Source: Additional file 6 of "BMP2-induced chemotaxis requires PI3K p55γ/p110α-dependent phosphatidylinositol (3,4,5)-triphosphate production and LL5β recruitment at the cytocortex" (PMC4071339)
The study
The authors work with C2C12 cells, undifferentiated multipotent mouse myoblasts used as a model of mesenchymal progenitors. They ask how the growth factor BMP2 signals through its receptors and PI3K, and how this relates to the actin cytoskeleton and cell migration.

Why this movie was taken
It is the live-imaging part of the work on the cells' response to BMP2. Living C2C12 cells on a heated, CO2-supplied microscope stage were filmed by differential interference contrast (DIC), with BMP2 applied (10 nM in the matching figure) after serum starvation. There is one greyscale panel and no fluorescent marker; bright and dark shading reflects optical gradients, not the amount of any molecule. The file has 91 frames and no printed clock. The text discusses about 90 min of BMP2 treatment, but the frame interval and the exact moment of BMP2 addition are not stated for the movie. The scale bar is unlabelled; it is 20 µm in the matching figure.

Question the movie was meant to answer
What, if anything, changes in the shape, surface, edges and orientation of the cells over time with BMP2?

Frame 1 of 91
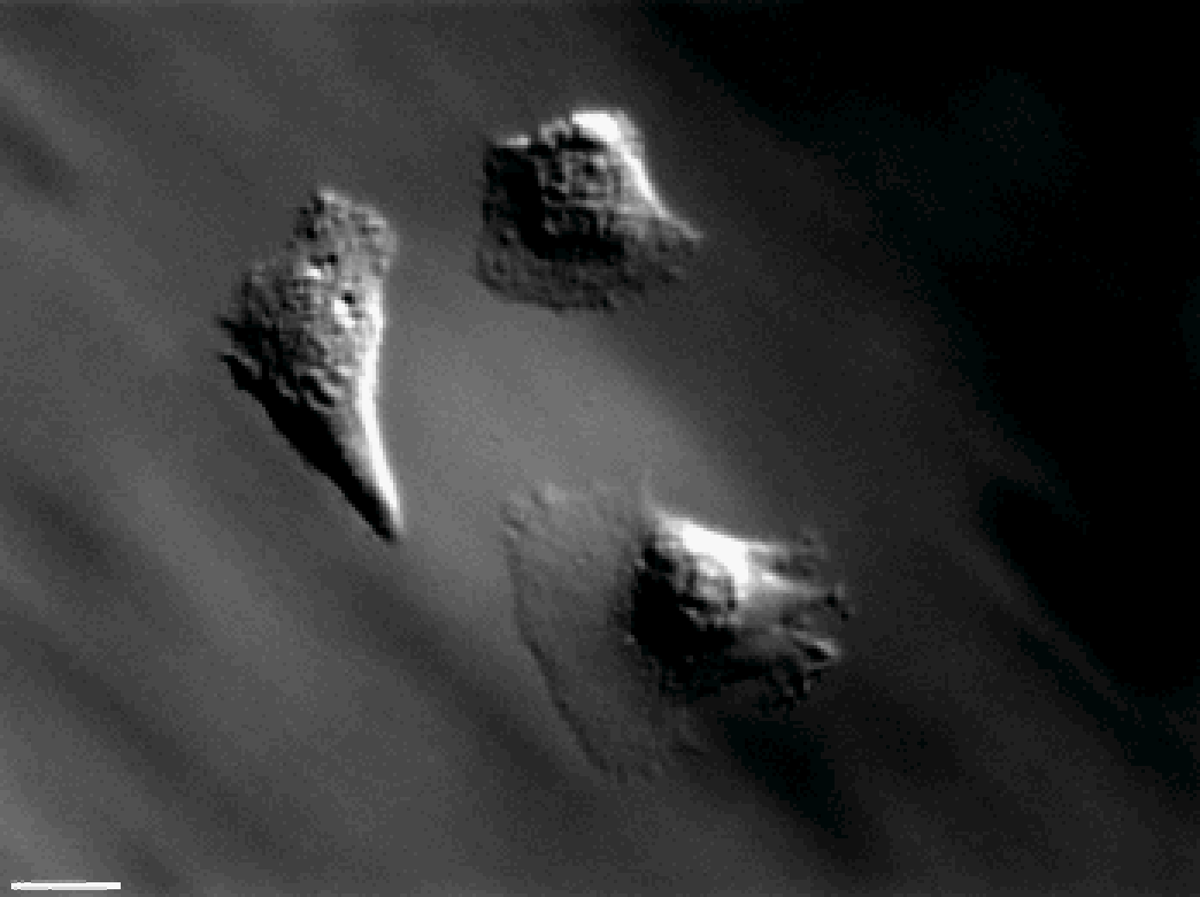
These mouse myoblast-lineage progenitors move by polymerising actin against the membrane to push out thin lamellipodia, gripping the substrate through adhesions, and pulling the rear forward with myosin. In other work, BMP2 binding to its type I and type II serine/threonine kinase receptors activates Smads and, separately, PI3K, whose lipid product PIP3 can recruit regulators of Rac and Cdc42 and so direct actin assembly. Serum starvation lowers the background from other growth factors, and the experiment asks whether BMP2 then changes the cells' edges, surface and orientation.

The three cells are separate, adherent and already differ in polarity. One has a broad, granular body that narrows to a smooth, thick tail, probably under contractile tension. A second is compact, with a thick body and a short, thin skirt on one side. The third has spread a wide, very thin lamella from one side of its thick, probably nucleus-containing body, while the opposite side ends in ragged, finger-like extensions, which may be retracting attachments or small protrusions.

Some polarity and spreading are therefore present at the start, though a single frame cannot show which edges are advancing. Because the moment of BMP2 addition is not given, this state cannot be assumed to be unstimulated.

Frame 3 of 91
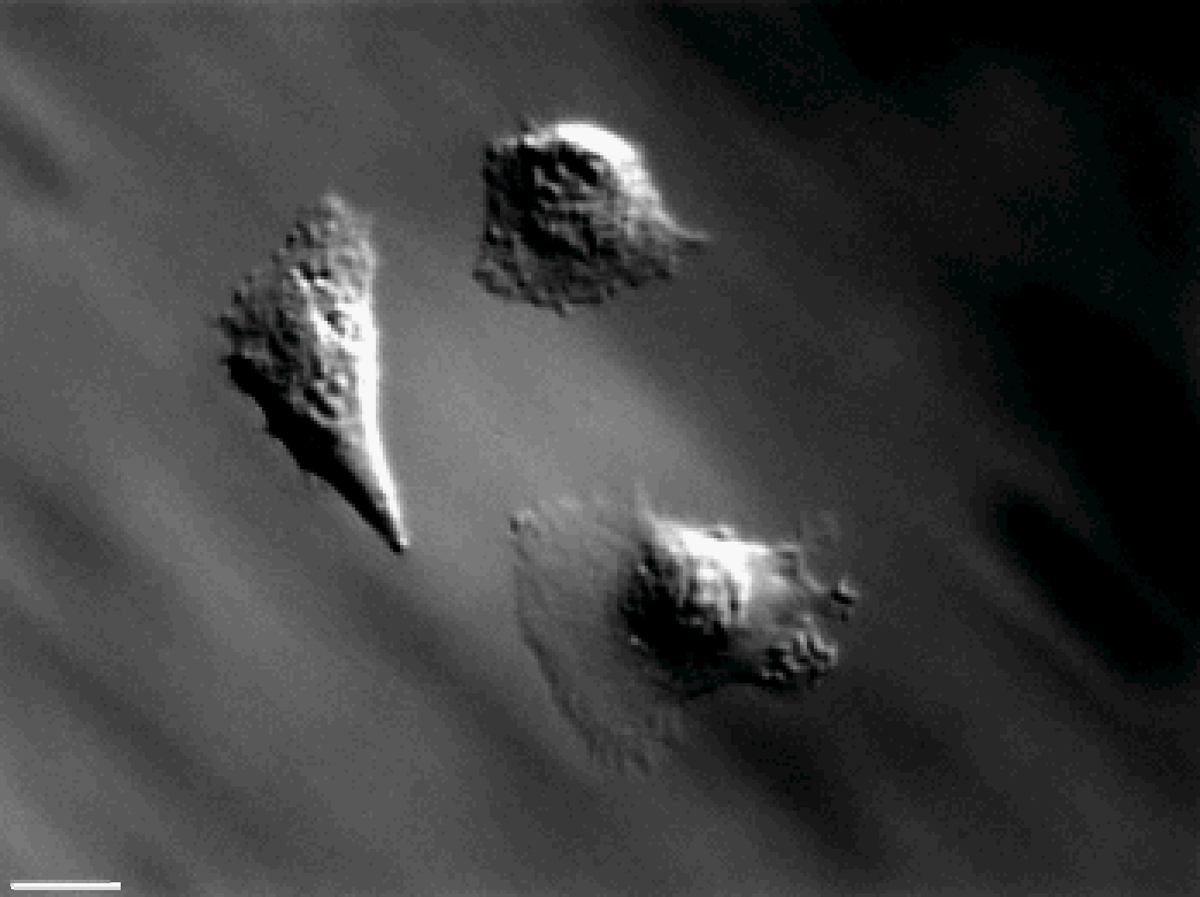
The cells are remodelling their edges locally without yet moving off or reorienting. The most active region is the ragged side of the third cell. Its separate fingers have shortened or merged into a more continuous margin with a knobbly cluster at one corner, and a thin spike rose there and was gone by the next frame. Such fast turnover suggests short-lived actin protrusions folding back as small ruffles, although blebs or retracting attachments could look similar. That cell's broad lamella holds its position, apart from a brief fold at one corner and a slight withdrawal, so it is not advancing as a leading edge.

In the tailed cell, the blunt lobe opposite the tail has narrowed along one flank, while the tail remains anchored and reaches slightly farther. The compact cell has smoothed its thick shoulder and drawn out a fine point, probably by shifting cortical tension and adhesion. Each cell is changing differently, so nothing here can yet be attributed to BMP2 rather than ordinary motility.

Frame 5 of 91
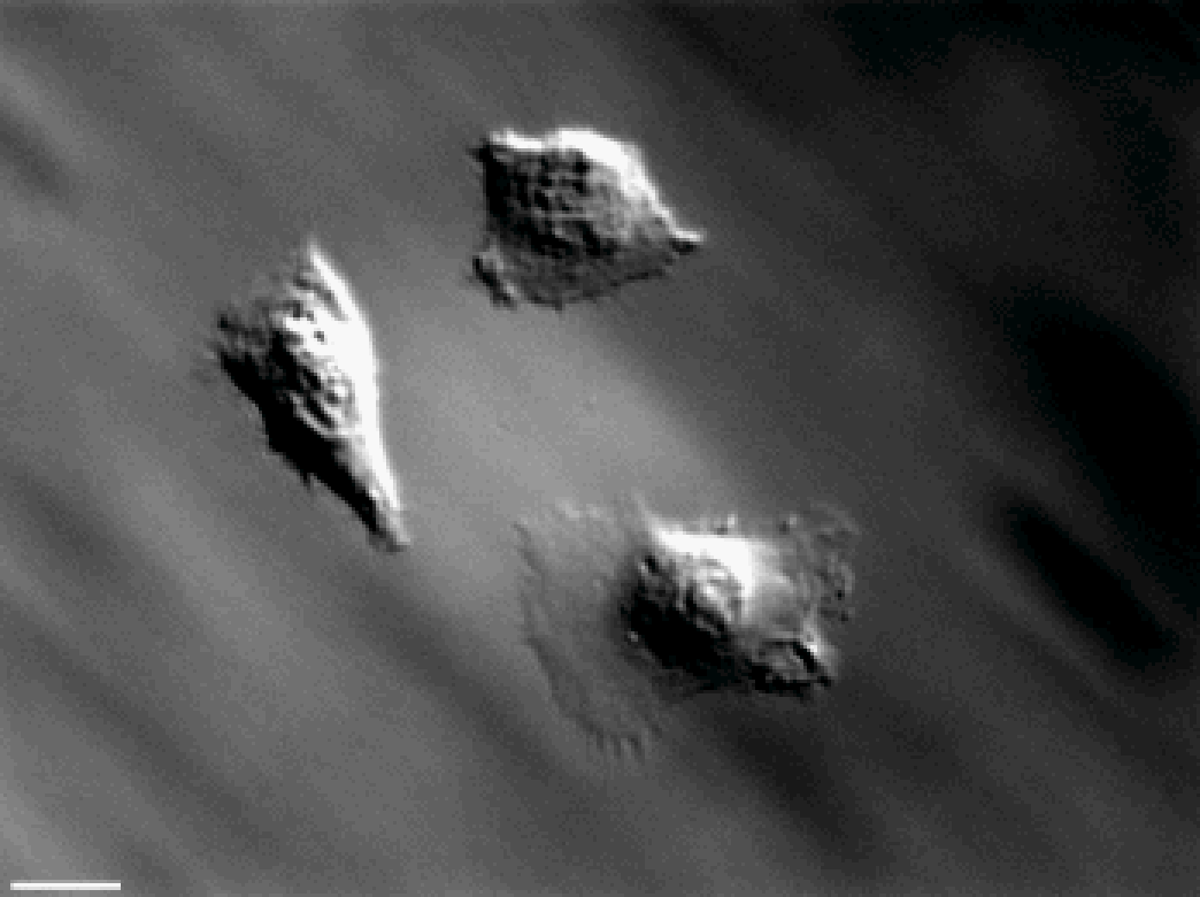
The tailed cell is pulling in the lobe opposite its tail, the clearest change so far. Over two frames this lobe shrinks from a blunt, granular sheet to a narrow point, and the granules in the body shift about 2 µm toward the tail, as expected if myosin contraction draws the contents forward. Whether the body also thickens cannot be judged, because the whole field is still brightening and relief rises with it. The tail stays attached and its tip broadens into a small foot, so it may be starting to protrude, although a reversal of polarity is not established.

In the third cell, the ragged side now carries a thin, nearly continuous veil, with a curled fold at its lower corner. This favours protrusion and ruffling, probably by branched actin, over simple retraction there. Its broad lamella meanwhile withdraws slightly, leaving short teeth that are probably points of lingering adhesion.

The compact cell draws its margin straighter between sharper corners, one bearing a small ruffle-like cluster, consistent with tension between adhesions. All three cells are remodelling without a shared direction, so a BMP2 effect cannot yet be separated from ordinary motility.

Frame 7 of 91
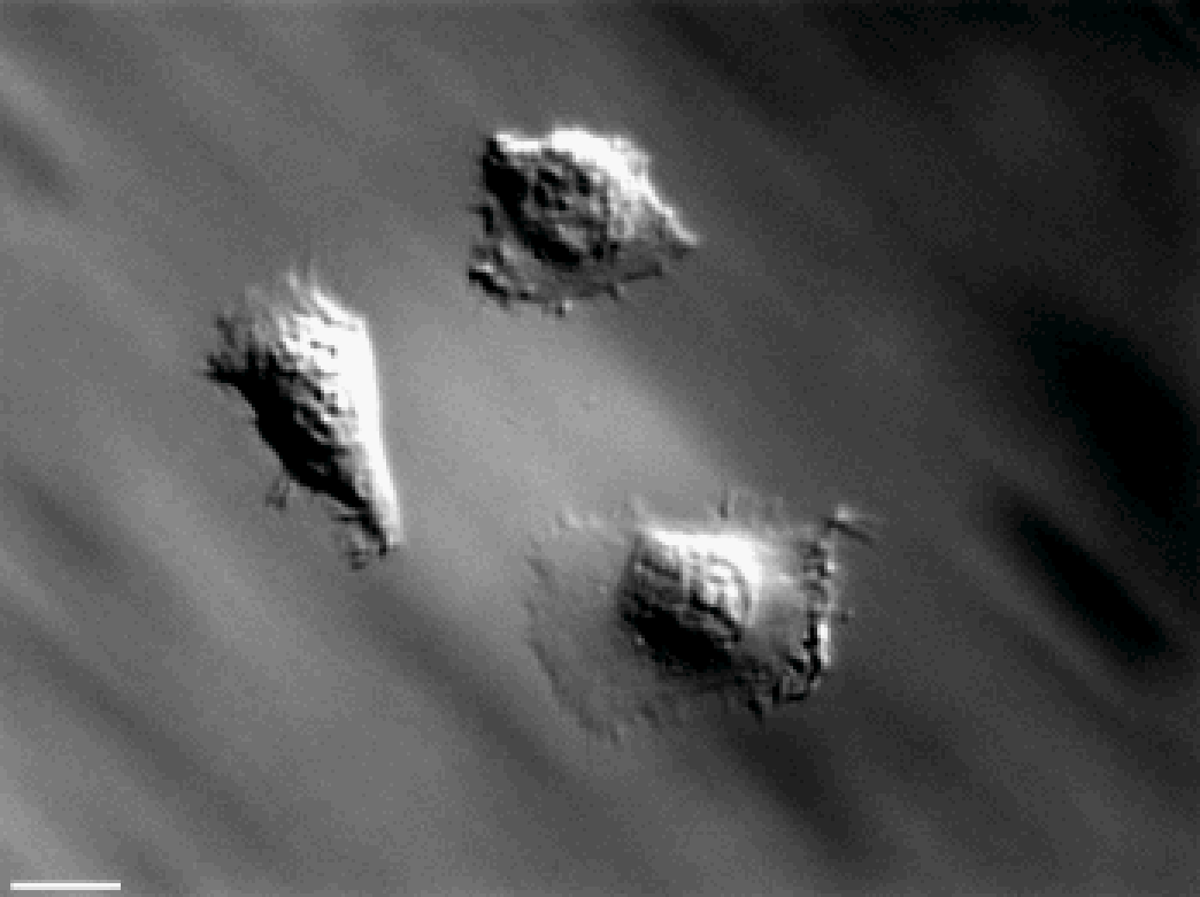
The tailed cell is shifting its body toward its tail, which makes the polarity reversal suggested earlier more likely. The opposite lobe pulls back further and frays into fine strands, probably retraction fibres left at lingering adhesions. Meanwhile the granular body moves into the narrow neck while the tail tip stays anchored, as expected if myosin pulls the contents toward a firm attachment. Small, thin protrusions now emerge beside the tip and along the adjoining flank, so the former tail may be becoming a front.

In the third cell, the veil on the ragged side folds into a thick ridge along its edge. This fits actin-driven ruffling, in which a poorly attached lamellipodium lifts and curls back, and a spiky cluster still projects at its upper corner. The opposite lamella continues its slow withdrawal.

The compact cell's corner cluster opens into a ruffled, thin skirt around its thicker body. Ruffling now appears in two cells, but without an untreated comparison it cannot be assigned to BMP2.

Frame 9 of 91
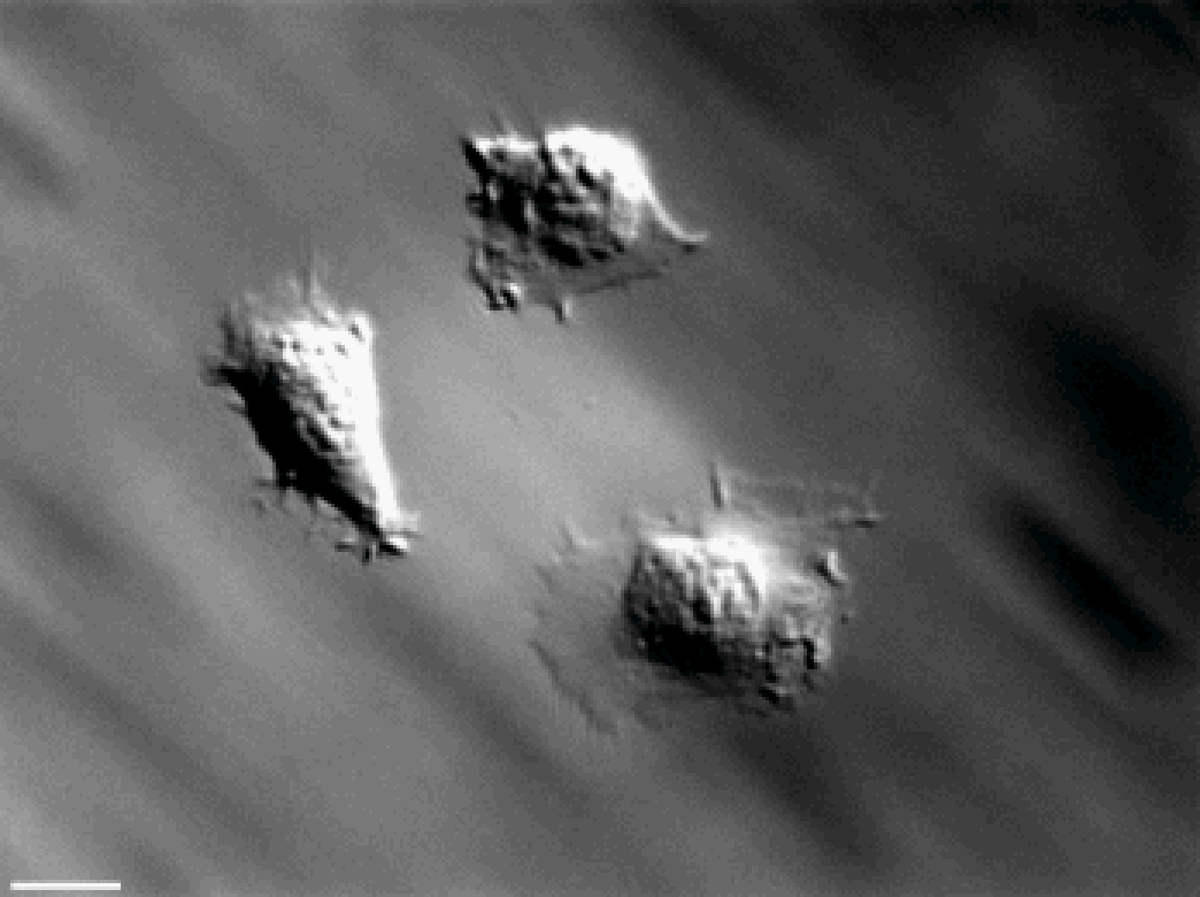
The tailed cell continues to favour its former tail as the new front. Its opposite lobe shortens into a blunt, thick end trailing fine strands, while the tail tip splays into a small ruffled foot. The short protrusions along the adjoining flank are now partly linked by a thin veil, suggesting that local actin assembly is filling the gaps between spikes. The body moves about 2 µm farther toward this end, slowing by the last frame, so the contents are following roughly in step with the modest protrusion.

The compact cell is becoming more polarised. One side extends an irregular, ruffled skirt, where a spike appears and vanishes within a frame, while the opposite flank hollows inward and leaves a slender curved process, probably a tethered adhesion under contractile tension.

In the third cell, the thick ridge breaks into separate folds as a very thin sheet spreads between a spike and the neighbouring corner. Ruffle collapse and fresh protrusion therefore coexist. The opposite lamella thins but largely holds its outer margin. Protrusion is now active in all three cells, but their directions differ and BMP2 dependence remains untested here.

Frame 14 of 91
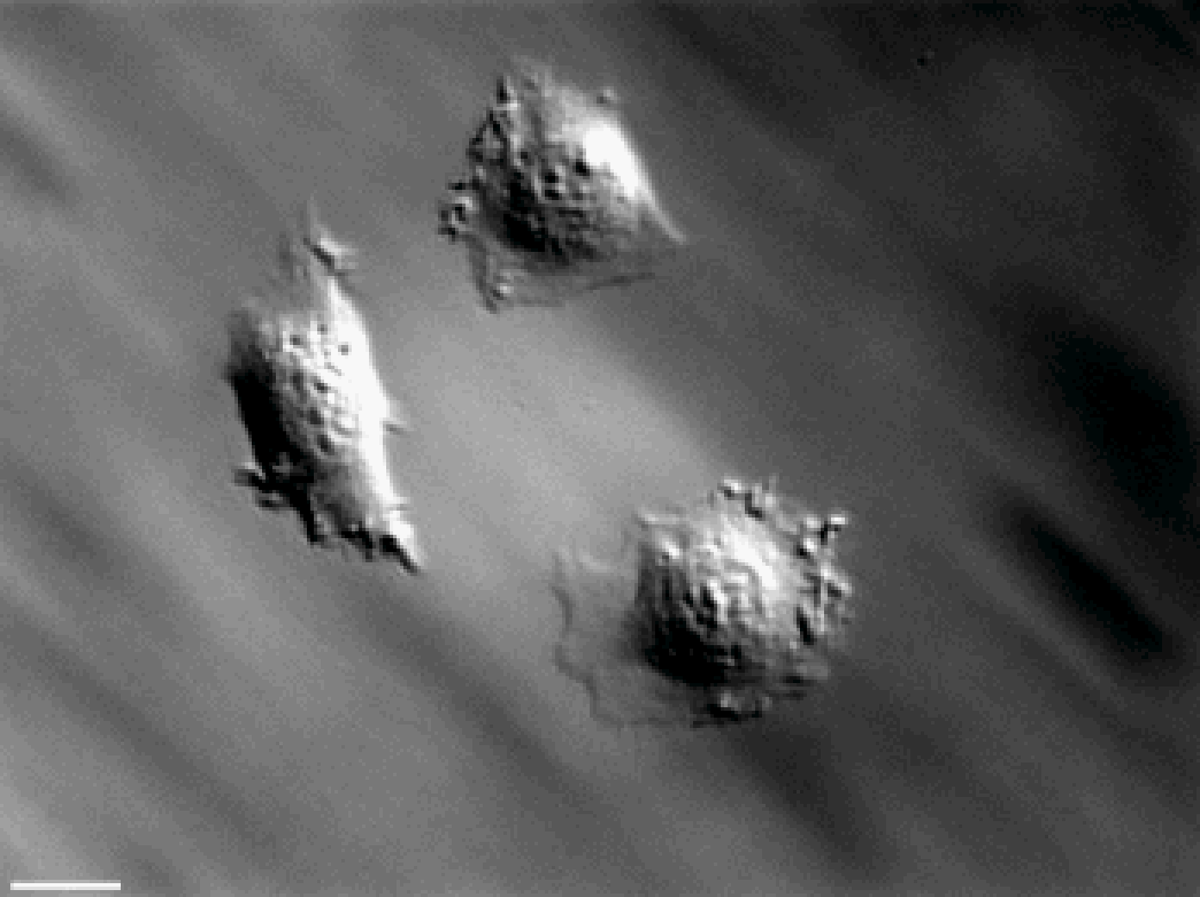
The tailed cell now protrudes at both ends, so the simple polarity reversal proposed earlier needs revising: its retracting lobe has restarted. A thin, ruffled extension grows from that blunt end over several frames and then narrows to a point, while the former tail widens as body material fills it and its end becomes a broad, ruffled margin. The cell is therefore more evenly elongated, with two ends probably competing for actin assembly and adhesion.

The third cell folds the thin sheet back soon after it spreads. A thick ridge forms along the margin, then breaks into knobs closer to the body, consistent with ruffles moving rearward on retrograde actin flow. Its opposite lamella withdraws slightly and loses some teeth, as if lingering adhesions released.

The compact cell shifts protrusion around its perimeter, raising a new ruffled lobe beside its older skirt, while its curved process shortens and straightens, probably under tension. Ruffling persists in all three cells, but no common orientation has emerged.

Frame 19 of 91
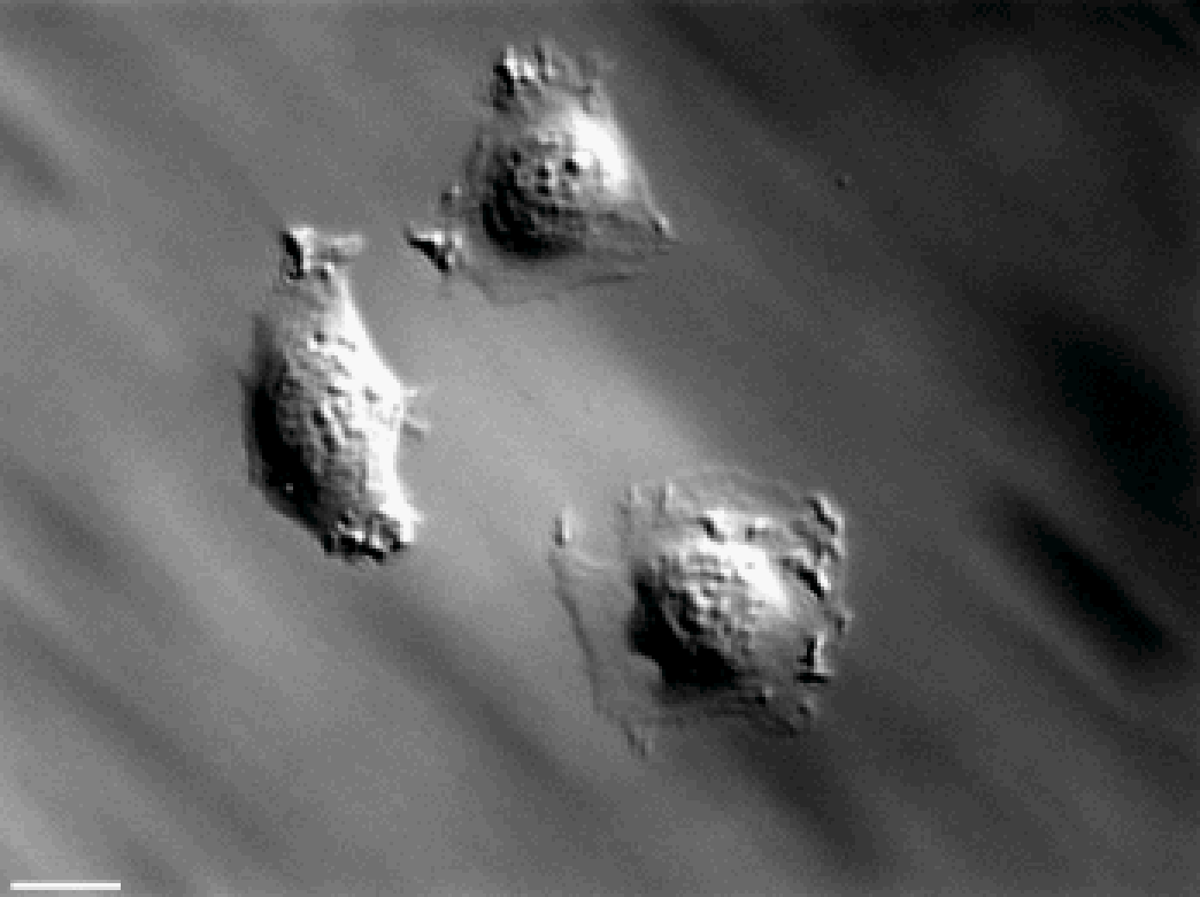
The cells are gathering protrusion into fewer, more discrete zones, most clearly in the compact cell. Its flank nearest the tailed cell, formerly studded with ruffles, becomes smoother, while activity concentrates in a ruffled lobe at one end and a small outgrowth toward the tailed cell. This outgrowth begins as a fine spike, branches and then curls into a thick fold, probably as a poorly adhered protrusion lifts. It does not contact its neighbour.

The tailed cell still protrudes at both ends. Its restarted lobe expands into a ruffled head on a neck, while the former tail's margin compacts into a knobby cluster. Protrusions on the outer flank disappear, but the flank facing the other two cells grows a new cluster of spikes and small ruffles. Neither end has won.

In the third cell, a long ridge spans the upper margin, then gives way within a frame to a thin sheet with folds nearer the body, consistent with another ruffling cycle. Its opposite lamella becomes concave between two pointed corners, probably adhesions resisting contraction. BMP2 dependence remains unresolved.

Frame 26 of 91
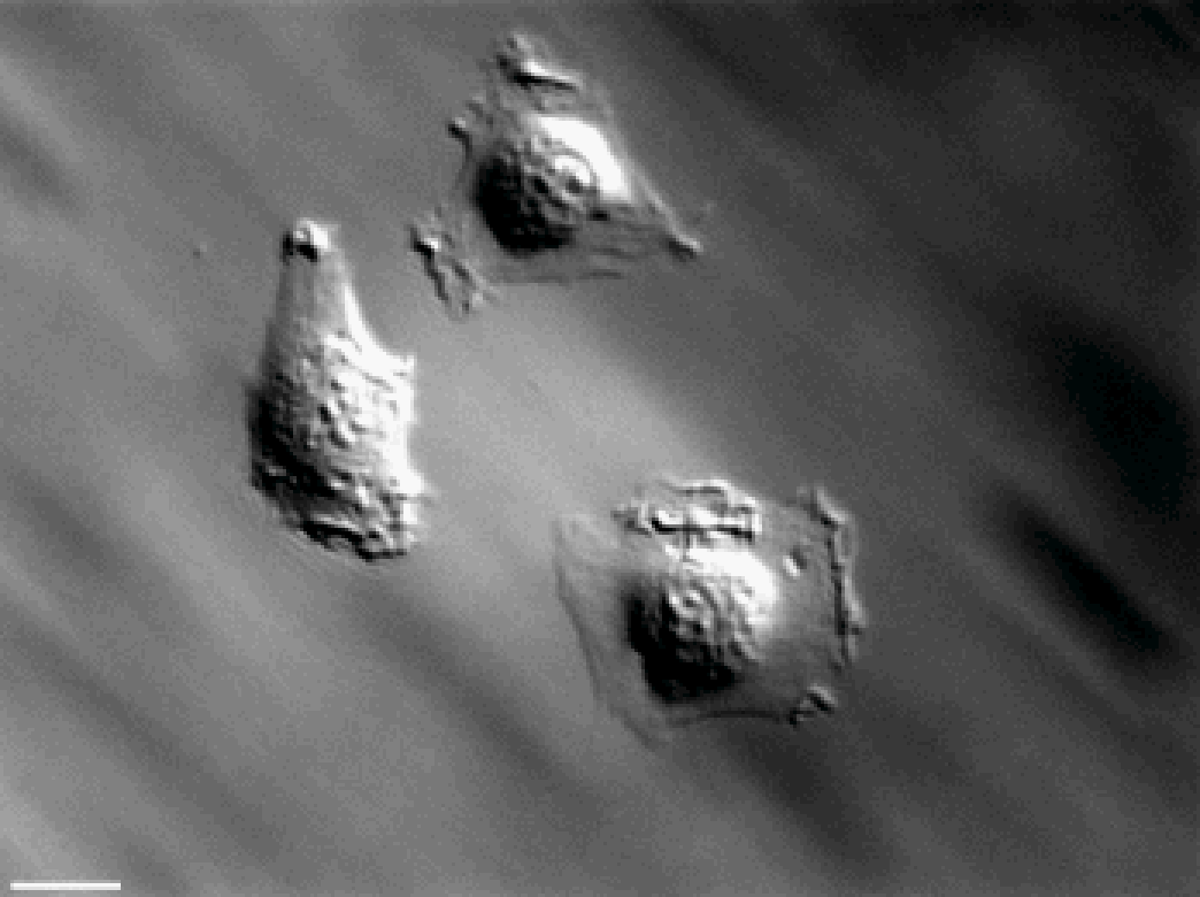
The tailed cell leans for now toward its former tail as the front. The restarted lobe loses its ruffled head and draws out into a smooth, tapered neck ending in a small knob, probably a contractile rear held by adhesion. Meanwhile the opposite end broadens and keeps ruffling, and flank protrusions grow, fold and merge into a straighter margin. The body hardly translocates, so this is a shift in where the cell protrudes more than migration, and the remaining knob could protrude again.

The compact cell reopens its curled outgrowth into a thin, folded fan, still short of its neighbour, and extends its far corner to a point. It thus becomes a three-cornered cell, probably under tension between adhesions.

The third cell repeats its ruffling cycle: a ridge rises along the upper margin, a thin sheet spreads beyond it, then thick folds stack nearer the body. Its adjoining side flattens into a clearer lamella with a ridged edge, advancing slightly. The cells still share no direction.

